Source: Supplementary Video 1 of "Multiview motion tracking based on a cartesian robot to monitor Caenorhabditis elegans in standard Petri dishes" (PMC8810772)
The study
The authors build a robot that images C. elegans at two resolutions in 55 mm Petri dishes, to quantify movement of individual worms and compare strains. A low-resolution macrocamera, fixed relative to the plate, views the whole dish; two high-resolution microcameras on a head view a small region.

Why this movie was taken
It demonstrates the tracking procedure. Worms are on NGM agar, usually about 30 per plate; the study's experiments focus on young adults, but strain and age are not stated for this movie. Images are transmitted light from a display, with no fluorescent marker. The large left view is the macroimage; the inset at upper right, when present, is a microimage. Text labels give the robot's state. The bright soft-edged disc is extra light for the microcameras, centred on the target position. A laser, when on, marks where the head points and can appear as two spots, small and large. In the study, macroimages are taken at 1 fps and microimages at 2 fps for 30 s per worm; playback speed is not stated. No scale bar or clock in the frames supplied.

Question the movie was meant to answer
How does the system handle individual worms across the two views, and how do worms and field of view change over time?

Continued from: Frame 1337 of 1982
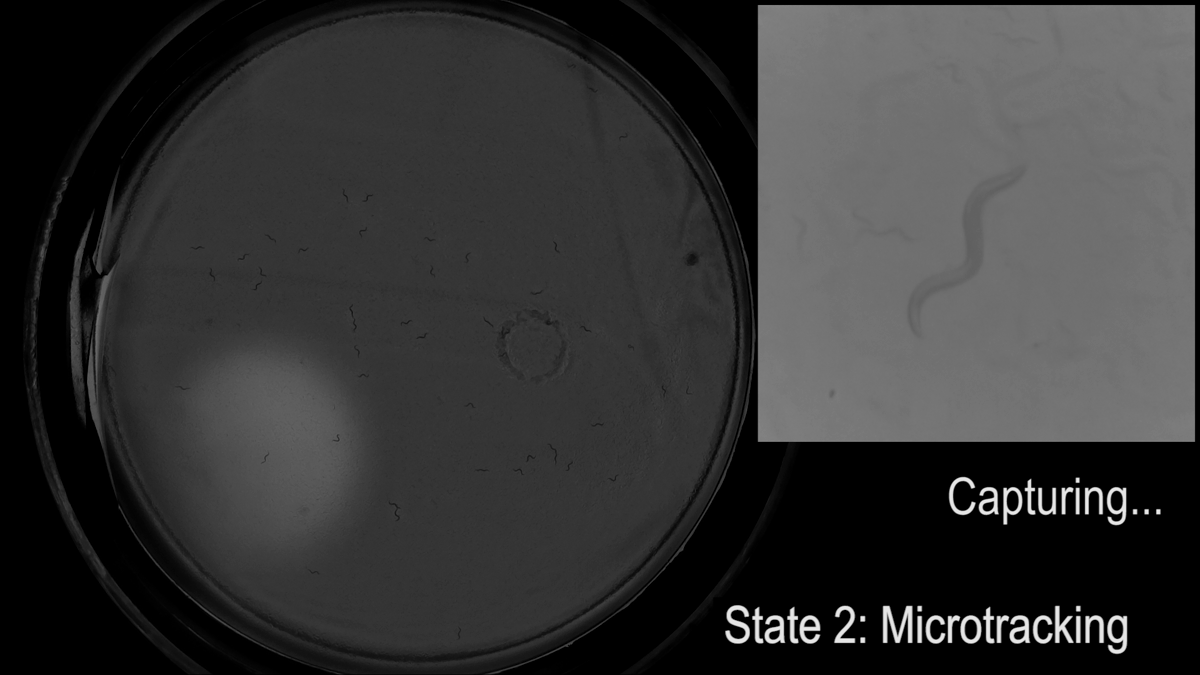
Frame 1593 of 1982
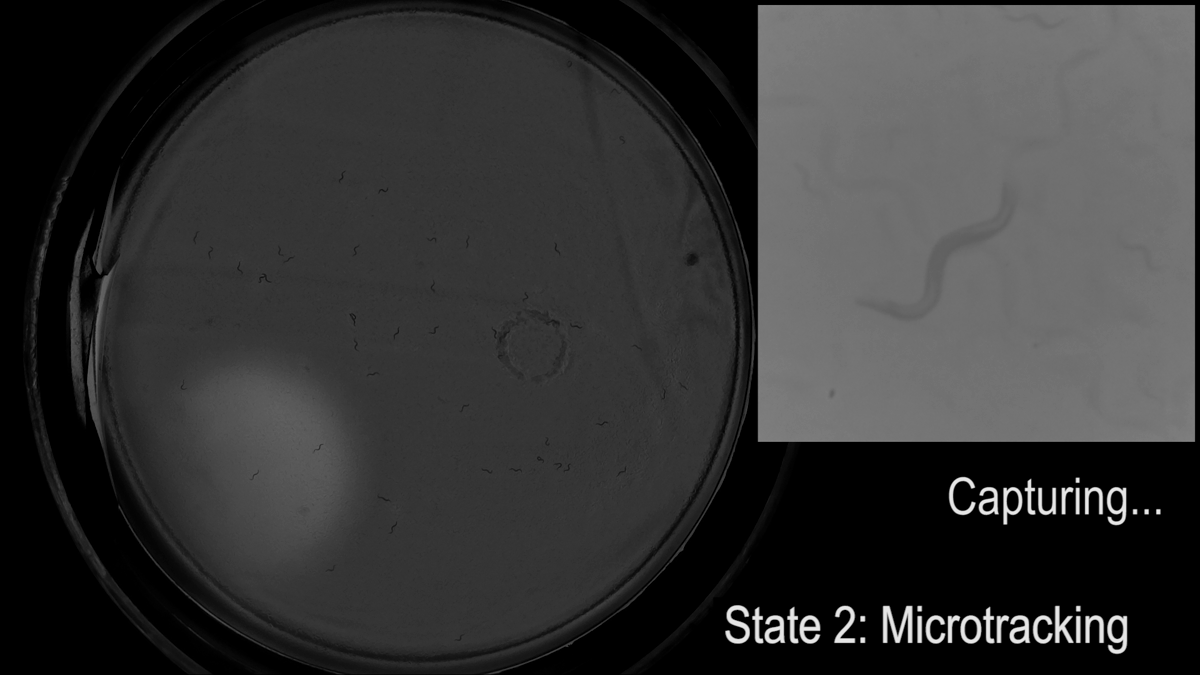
The selected worm sustains a run, travelling about 1.5 body lengths farther toward the plate rim without a reversal or deep turn. Its leading end swings from one side to the other about five times, and the bends pass back toward the trailing end while the worm holds nearly the same heading. This strengthens the forward-crawling reading. Head motor circuits probably start each bend, while B-type motor neurons pass it backward, as in other forward-moving worms. The worm stays near the centre of the close view because the head follows it.

The neighbour in the light straightens from a hook into a crawling posture and then runs about 1.5 body lengths in a new direction, back the way it had come, as expected after a reorienting turn. Neither animal shows light-induced arrest.

The touching pair below the light gradually separates to about two body lengths, favouring temporary contact over aggregation or mating. Farther off, one worm outside the light briefly curls into a loop and reopens, possibly an omega turn. Two other pairs overlap or touch, so encounters remain scattered and individual.

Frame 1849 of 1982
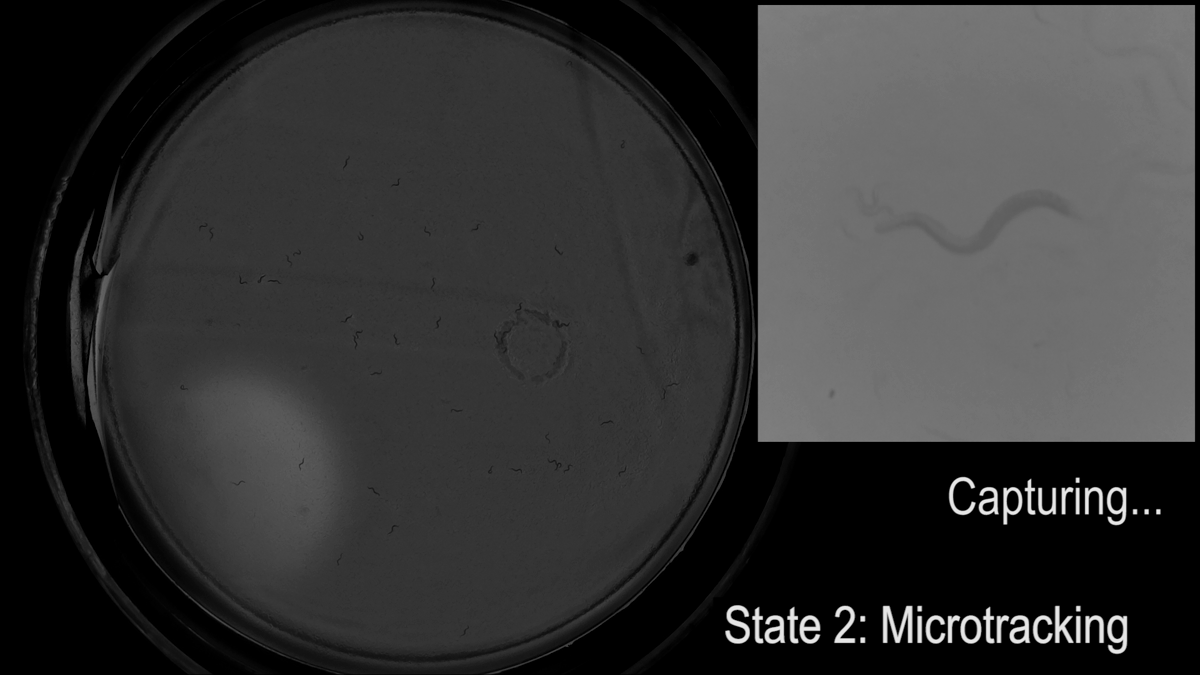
The selected worm keeps crawling rim-ward but gradually veers, its body axis rotating by roughly 50 degrees, from a steep slant to nearly level, over about one and a half body lengths, without a deep fold or obvious reversal. Steering by a slight dorsal–ventral bias in successive head bends would produce such a curve, as in other work on gradual turning, but no cue is visible here. Its leading tip swings from side to side and the bends pass backward, while a wavy track continues from its trailing end, strengthening the forward-crawling reading.

At the end, its leading tip reaches a small tangle of thin marks in the agar, much narrower than its body and perhaps left by a smaller larva. Its body wave then stalls: the last postures are almost the same and the body hardly advances, while the tip alone still shifts. These views lie much less than one wave cycle apart, so this is a real slowing rather than a missed cycle.

The neighbour travels about two body lengths, showing that low travel was temporary. Below the ring, three worms now lie close together, but most others remain scattered, so this could still be chance meeting.

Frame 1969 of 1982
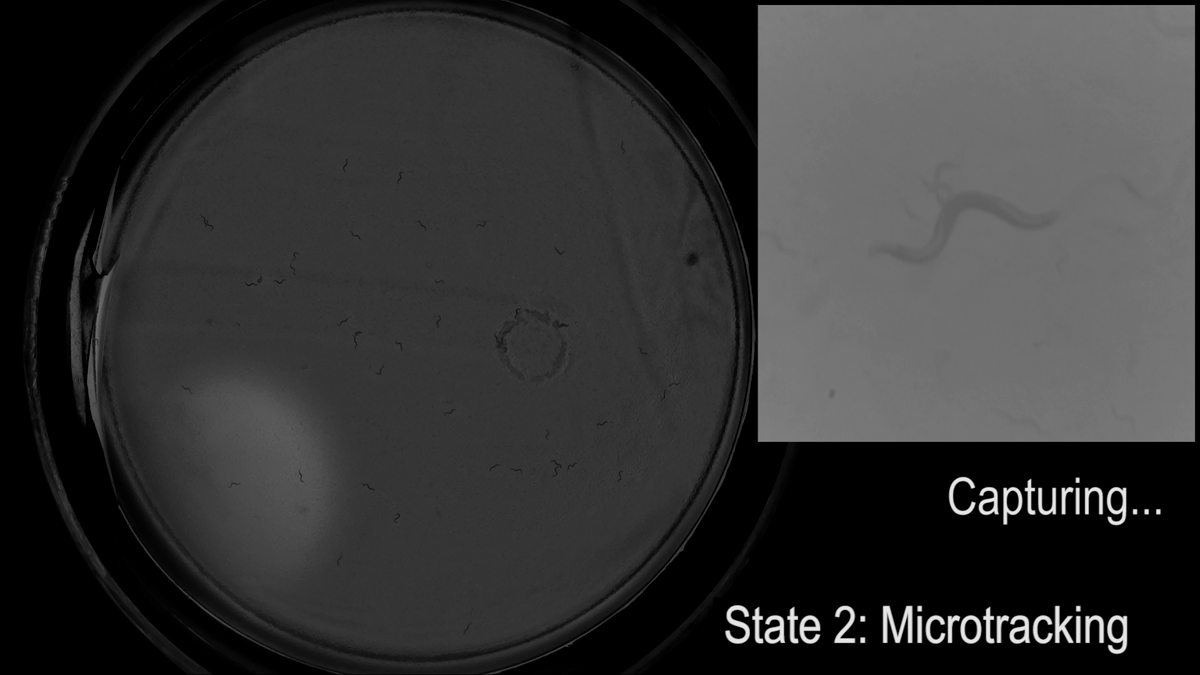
The selected worm first stays stalled at the small tangle of marks, its bends frozen for more than a second, then resumes forward crawling past it at about its former pace. Its tip moves before the rest of the body: it bends sharply to one side and then curls back toward the rim, and the body follows through the same curve. The tangle ends up beside the body more than a third of the way back, and the nearby bend stays almost level with it. The body therefore slides through a bend nearly fixed on the agar, so muscle contraction becomes travel with little slip. The head probably sampled or steered around the disturbed surface, but an unprompted pause and bend is equally possible.

The neighbour also advances, by nearly one body length. Across the plate, a worm that looked like a tiny loop has opened, suggesting a transient deep bend. The three worms below the ring remain close and two of them touch, so lasting association there is still unresolved.

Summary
Each worm crawls by passing dorsal–ventral bends along its body, presumably through alternating contraction of body-wall muscle, while its nervous system sets speed and direction. No clock is shown, so times are frame numbers; the plate view refreshes every 30 frames, which is about one second at the study's rate. From frame 1, roughly 40 worms crawl independently. They appear still between frames 101 and 117 because one image is held. Crawling continues in many directions, with no obvious population-wide change in pace. The selected worm almost stops around frames 150–270 as light builds around it, then crawls on and steers rim-ward. By frame 949 the laser reaches it, and its pace afterward matches that before. The close view appears by frame 1081, and bends travel from the rim-side end backward, about one cycle every three to four seconds. This sustained rim-ward run, led by a pale end that is probably the pharynx, is probably forward crawling. It veers by about 50 degrees by frame 1849, stalls for about two seconds at a tangle of thin surface marks, then bends past it by frame 1969. Elsewhere some worms reverse, curl and reopen, or touch and separate.

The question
The movie answers this partly. It clearly shows how one worm is handled: it is selected in the whole-plate view (by frame 101), the head approaches it (frames 101–949), focusing follows (by frame 1077), and the close view then resolves its body wave (frames 1081–1969). The worm stays in that view while its surface tracks slide past and the extra light shifts rim-ward with it, so the macroimage reports its path and the microimage its posture. The other worms keep moving across the plate, but only one reaches the close view. Strain comparison, long-term identity, exact speed and tracking accuracy are not shown.

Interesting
First, the selected worm's body wave stalls when its tip reaches the tangle (about frames 1829–1885), the tip moves first, and the body then bends past. It may be sensing surface texture or residue; a spontaneous pause is equally possible. Confidence is high for the stall and low for the cause. Repeated encounters with fresh and marked agar, using wild-type and mechanosensory or chemosensory mutants, would test this.

Second, the neighbour shuttles back and forth to frame 813 with little net travel, backs up about one body length to frame 1021, curls tightly twice, and from about frame 1381 runs some four body lengths in a new direction. This looks like dwelling, then reversal and sharp turning, then a sustained run, with moderate confidence. It and the selected worm also pause together as the light builds, though two other lit worms do not, so a light or vibration effect remains possible. Longer tracking with and without the extra light, including *lite-1* mutants, would separate these.

Third, a loose group remains below the ring from frame 1 to frame 1969, even after the light leaves. Its members move more slowly than worms elsewhere, and two lie end to end from about frame 573 to 1400. Food or social cues could retain worms, but membership partly changes and chance is possible, so confidence is low. Mapping bacteria, tracking identities and comparing with randomised positions would test it.

